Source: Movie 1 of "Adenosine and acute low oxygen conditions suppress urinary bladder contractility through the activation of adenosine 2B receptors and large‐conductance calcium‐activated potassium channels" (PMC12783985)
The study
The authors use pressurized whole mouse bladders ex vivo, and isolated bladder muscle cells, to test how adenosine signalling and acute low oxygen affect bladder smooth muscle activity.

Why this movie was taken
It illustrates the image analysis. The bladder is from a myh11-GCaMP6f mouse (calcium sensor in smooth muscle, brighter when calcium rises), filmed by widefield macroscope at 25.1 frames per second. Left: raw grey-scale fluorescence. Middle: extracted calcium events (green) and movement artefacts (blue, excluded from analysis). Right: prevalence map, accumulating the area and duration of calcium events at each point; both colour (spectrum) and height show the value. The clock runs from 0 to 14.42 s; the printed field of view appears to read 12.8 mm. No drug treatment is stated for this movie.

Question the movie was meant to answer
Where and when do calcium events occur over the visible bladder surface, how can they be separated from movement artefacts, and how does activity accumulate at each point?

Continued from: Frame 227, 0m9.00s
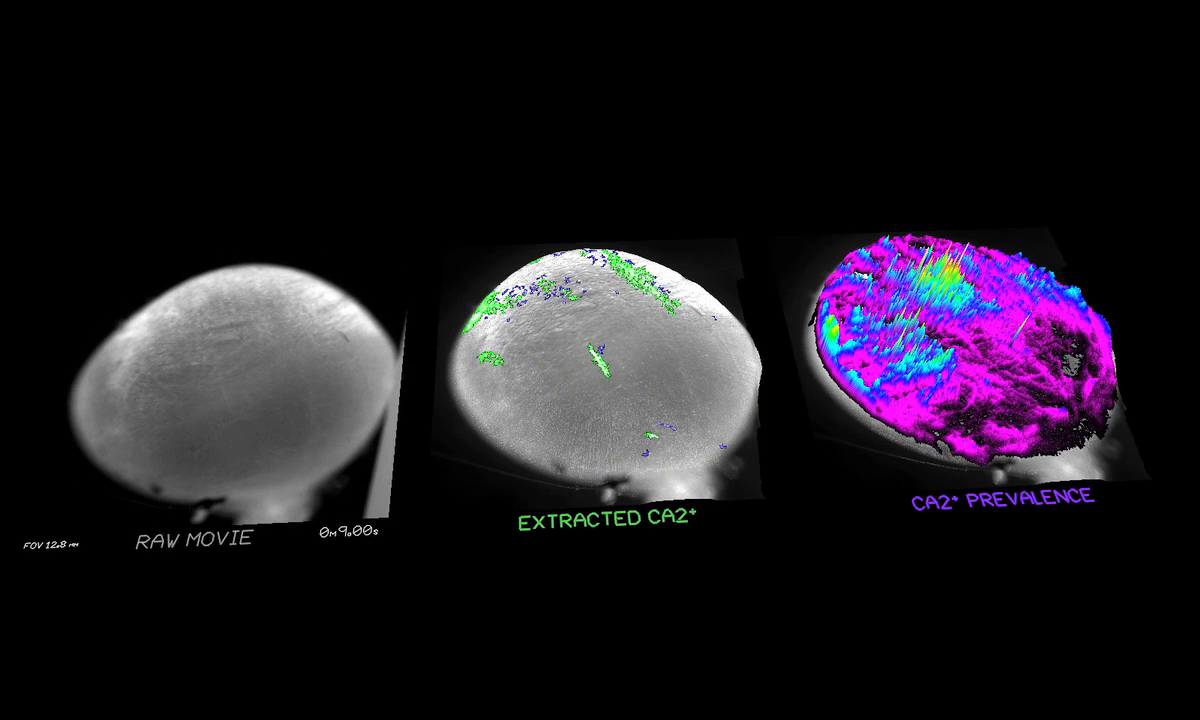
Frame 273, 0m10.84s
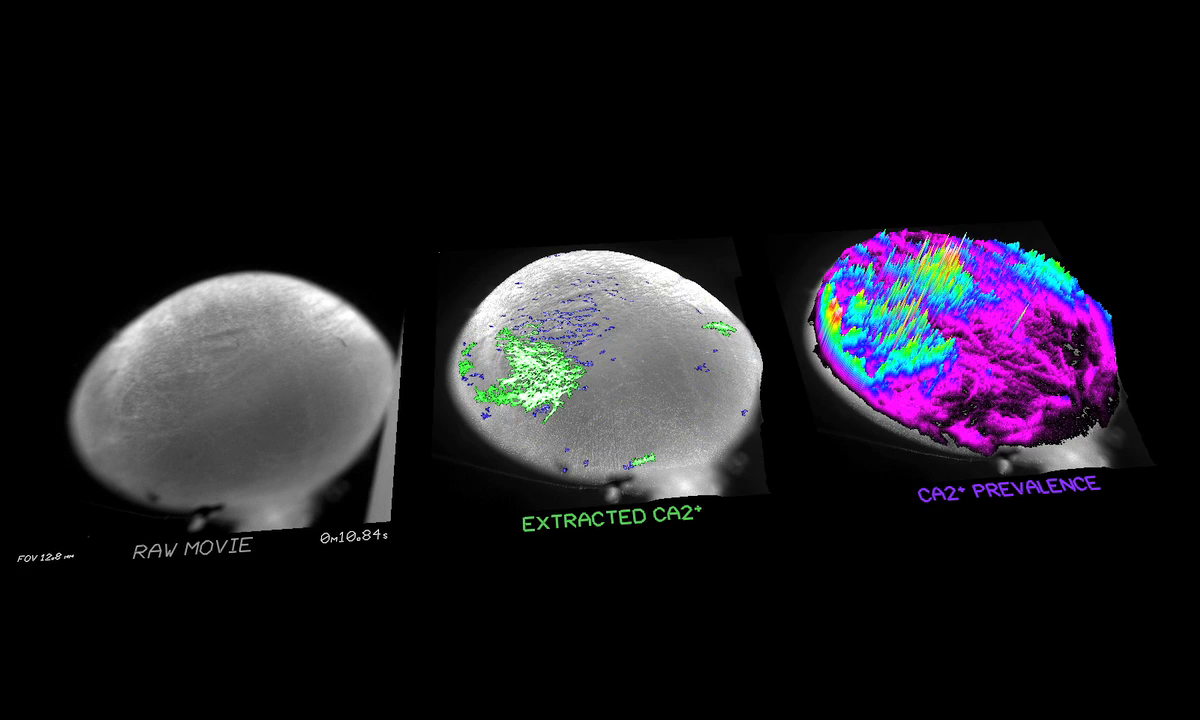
Excitation is sweeping from the upper wall down the near flank and into mid-wall, and the flank it crosses visibly contracts. After thinning at 9.32 s, upper-wall bundles fill a broad band by 9.60 s. Activity then shifts onto the flank, forms two lobes around a quieter gap by 10.24 s, and merges inward into a compact mid-wall patch by 10.84 s. This largely retraces the event at about 1.8–4.2 s, and the gap lies close to the hollow of that event, so a preferred path around a poorly recruited spot is likely, set by coupling or wall architecture.

The near-flank margin moves inward by about 0.15 mm between about 9.5 and 10.7 s, roughly half a second behind the calcium, while the dome outline stays put. Bundles here are therefore probably shortening and pulling in their own stretch of wall. Such local pulls could stretch neighbours and help the relay. Movement artefacts meanwhile fill the upper wall as its calcium falls.

The opposite upper flank fires separately for about a second, fading by 10.52 s. A brief event on the opposite lower flank at 9.92 s coincides with partial filling of the silent patch, so some of that muscle is probably excitable, though motion remains possible. Prevalence rises most along the near flank and adjoining mid-wall, and on the opposite upper flank.

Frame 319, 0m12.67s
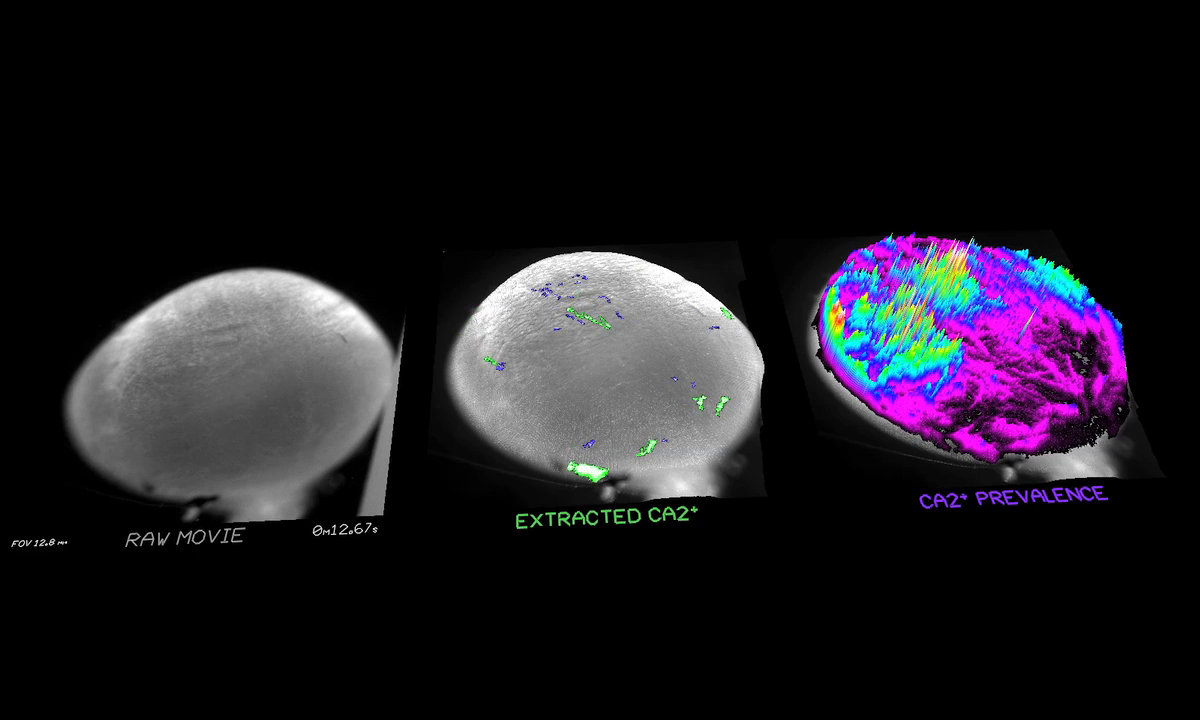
The sweeping event dies out, the visible muscle falls silent, and the contracted flank relaxes before small bundles restart in scattered places. The compact mid-wall patch breaks into streaks by 11.16 s, leaving only a remnant on the lower near flank at 11.43 s. Unlike the similar event at 4.2–5.1 s, it does not continue toward the opposite lower flank, so the shared route does not guarantee onward relay; those bundles may have been refractory or too weakly coupled.

Virtually no calcium event is detected from about 11.7 to 12.2 s, the quietest phase so far, perhaps because much of the wall is recovering after firing. The near-flank margin is meanwhile still sliding back outward from its inward peak near 10.7 s and settles only at about 12.5 s. The muscle thus lets go more slowly than detectable calcium falls. Few movement artefacts are flagged during this smooth return, so their absence does not mean the wall is still.

By 12.35 s, oblique dome bundles, the opposite lower wall and muscle near the outlet fire separately. By 12.67 s the near flank joins, and the strongest patch lies near the outlet. No front connects them, favouring several local pacemakers, though shared stretch could trigger them together. Prevalence barely changes.

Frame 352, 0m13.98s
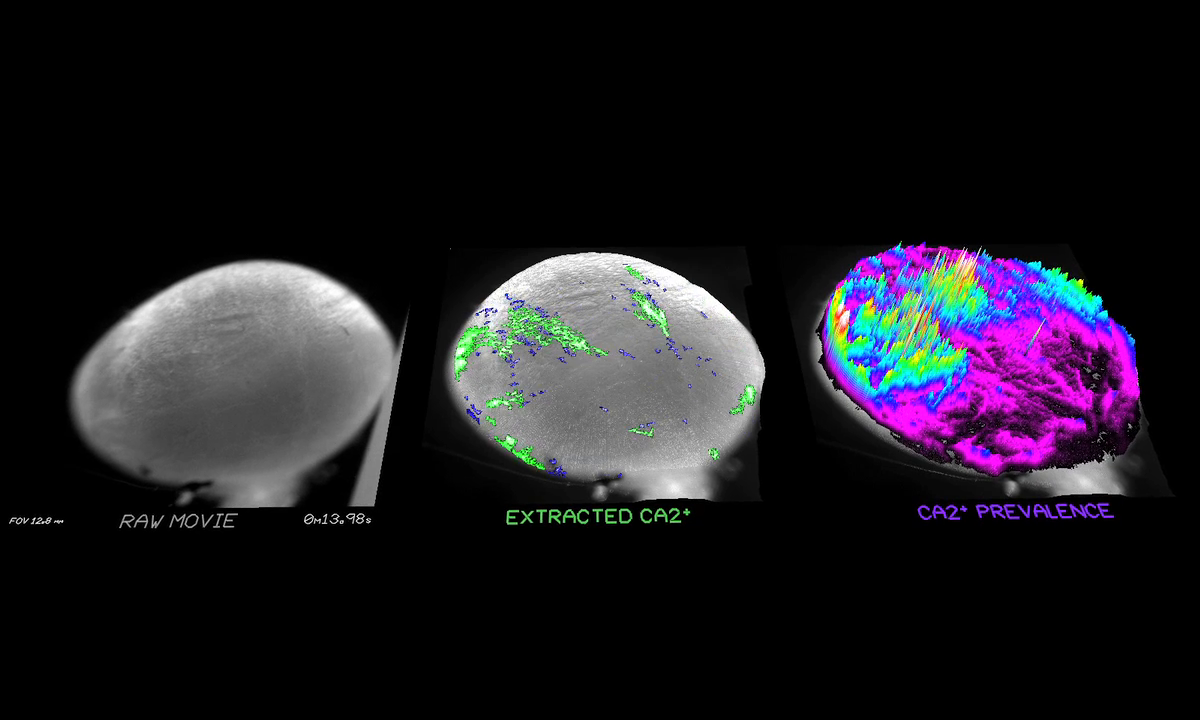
Excitation rebuilds from the lull into a broad near-flank event, but the first bundles to restart do not all lead it. The strong patch near the outlet grows until about 12.8 s, then breaks into small remnants along the outlet margin and is gone by 13.55 s without recruiting the wall above it. The opposite lower wall falls quiet by 12.91 s, so local firing often fails to recruit neighbours.

The near flank instead grows from small patches at 13.11 s to a cluster by 13.31 s. By 13.55 s it extends inward along an oblique band, which lengthens toward mid-wall by 13.98 s. At about 13.9 s a limb from this band and a lower patch again skirt the quiet spot on the flank that earlier sweeps passed around. Earlier sweeps ran from the upper wall down onto this flank, so the same wall can perhaps be entered from another end, although the upper-wall bundles, firing since 12.35 s, could have contributed.

The opposite upper flank fires from about 13.1 s and fades by 13.78 s, as a separate strand beside the dome lengthens; relay or independent firing could explain this. The lower near margin and opposite lower flank then join.

Prevalence rises most at the near-flank edge, while part of the opposite wall remains almost silent.

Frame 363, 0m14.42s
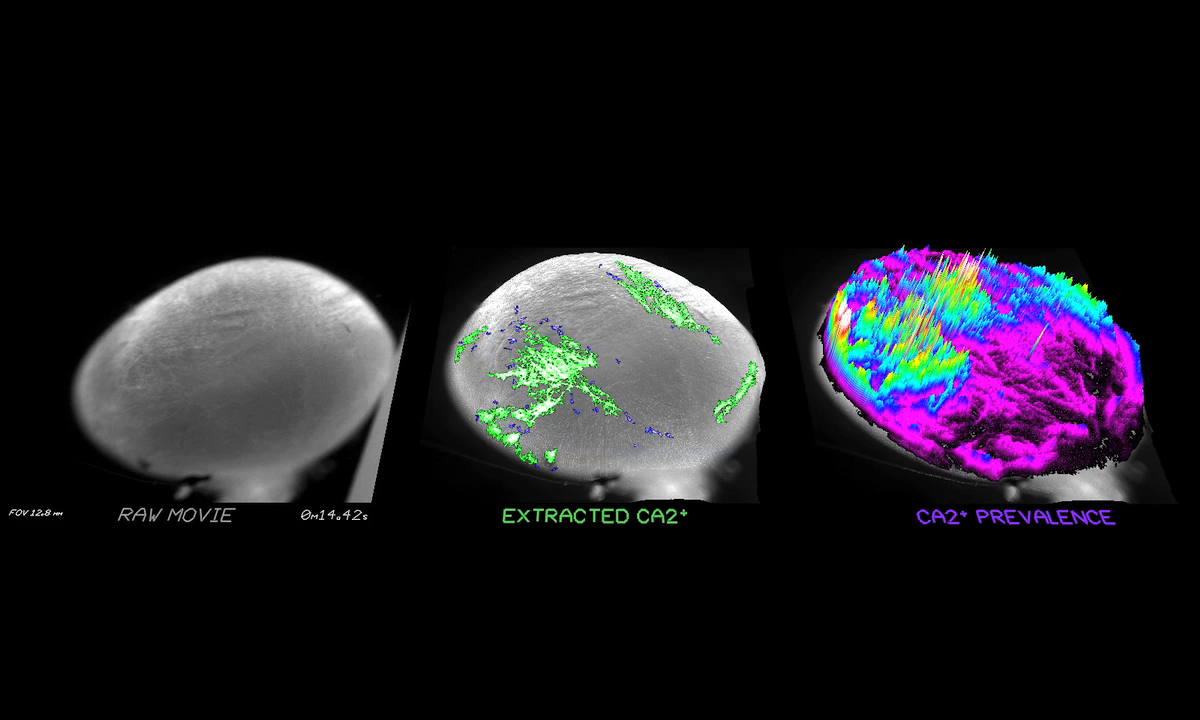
Two near-flank sources are converging on mid-wall. The upper band first sends a fine strand inward by 14.06 s; the strand detaches and is lost by 14.18 s, with only artefacts along its course, so this conduction seems to fail or pass quickly. The band itself shifts sideways more slowly, condensing into a bright mid-wall patch from 14.26 s as its flank end fades and artefacts trail behind. A lower-flank strand extends, retreats, then thickens and meets the patch by about 14.4 s, when a new oblique limb also leaves it. The near-flank margin is again being drawn inward, by roughly 0.1 mm since about 13.5 s, as the force of this event probably follows its calcium.

Compact mid-wall patches also formed at 4.22 and 10.84 s. These uneven intervals, and the different starting points, suggest a shared well-coupled region fed by several sources rather than one regular pacemaker, although stretch could contribute.

The oblique dome bundles and opposite flank lengthen separately. Prevalence changes little and part of the opposite wall stays nearly silent: over 14 s, activity is widespread but strongly uneven, with local pulls on the wall but no visible whole-organ contraction.

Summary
Detrusor muscle cells couple into bundles; action potentials admit calcium, which drives shortening. Here excitation is patchy from the start, with dome, flanks, mid-wall and outlet-side muscle active separately at 0 s. A branching mid-wall event builds by 0.6 s and peaks on the near flank about a quarter of a second later, probably as action potentials running through coupled cells. Slower, stepwise sweeps cross from the upper wall or near flank into mid-wall (1.8–5.1 and 9.3–11.2 s) at a few millimetres per second, more like relay between bundles. Upper-wall bundles merge around 6.1–6.3 s, and lower near-flank sources fuse around 7.3 s. Virtually no calcium event is detected from 11.7 to 12.2 s; scattered bundles then restart, and near-flank sources converge on mid-wall by 14.42 s.

Contraction is visible too. The near-flank margin is drawn inward by about 0.1 mm at 6.4–6.9 s and about 0.15 mm at 10.7 s, roughly half a second after calcium there, and relaxes over one to two seconds. No whole-organ contraction is visible, so these are local micromotions rather than emptying. In isolated rat bladders, such wall movement can occur without a pressure change (PMC6335571). The pattern suggests several local sources with variable coupling, although stretch could help recruit bundles.

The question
The movie answers where and when clearly for the visible surface. Events shift from the near flank (3.31 s) to scattered upper-wall and mid-wall bundles (6.97 s), then to mid-wall (10.84 and 14.42 s). Accumulation is also clear: it peaks in the upper wall by 6.97 s, then builds along the near flank and mid-wall. The near-flank margin totals about 4 s of detected activity, the opposite lower wall mostly under 1 s. The map combines area and duration, so it cannot by itself distinguish many brief events from few long ones.

Separation from movement is only partly answered. Excluded artefacts trail calcium by 0.2–0.3 s in mid-wall but coincide with it on the upper wall and near flank, and few are flagged while the flank smoothly relaxes. Some early detections flicker within 40–80 ms along with quiet wall, so residual motion or brightness steps probably leak through. A narrow prevalence spike, present from about 0.8 s within that flickering patch and fixed at one point, may be such a leak.

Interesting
First, compact mid-wall patches form near 4.22, 10.84 and 14.26–14.42 s after different approaches. This wall may be a well-coupled crossroads. I am moderately confident of the recurrence, less so of the cause. Longer recordings, local pacing and a gap-junction blocker, followed by mapping bundle anatomy, could test it.

Second, the opposite lower wall accumulates little activity although bundles beside it fire. It may be less excitable, poorly coupled or simply thinner or out of focus. The low score is clear, its cause uncertain. Electrical stimulation, sensor-expression imaging and rotating the bladder would separate these.

Third, events pass around nearly the same spot on the near flank at 3.3, 10.2–10.6 and 13.9 s, yet it is active at other times, as at 5.2–6.2 s. It can therefore be excited, but some approaches seem unable to recruit it, perhaps through one-way or weak coupling. I am fairly confident that it is bypassed, not of why. Pacing from different sides and imaging its bundle layout could test this.

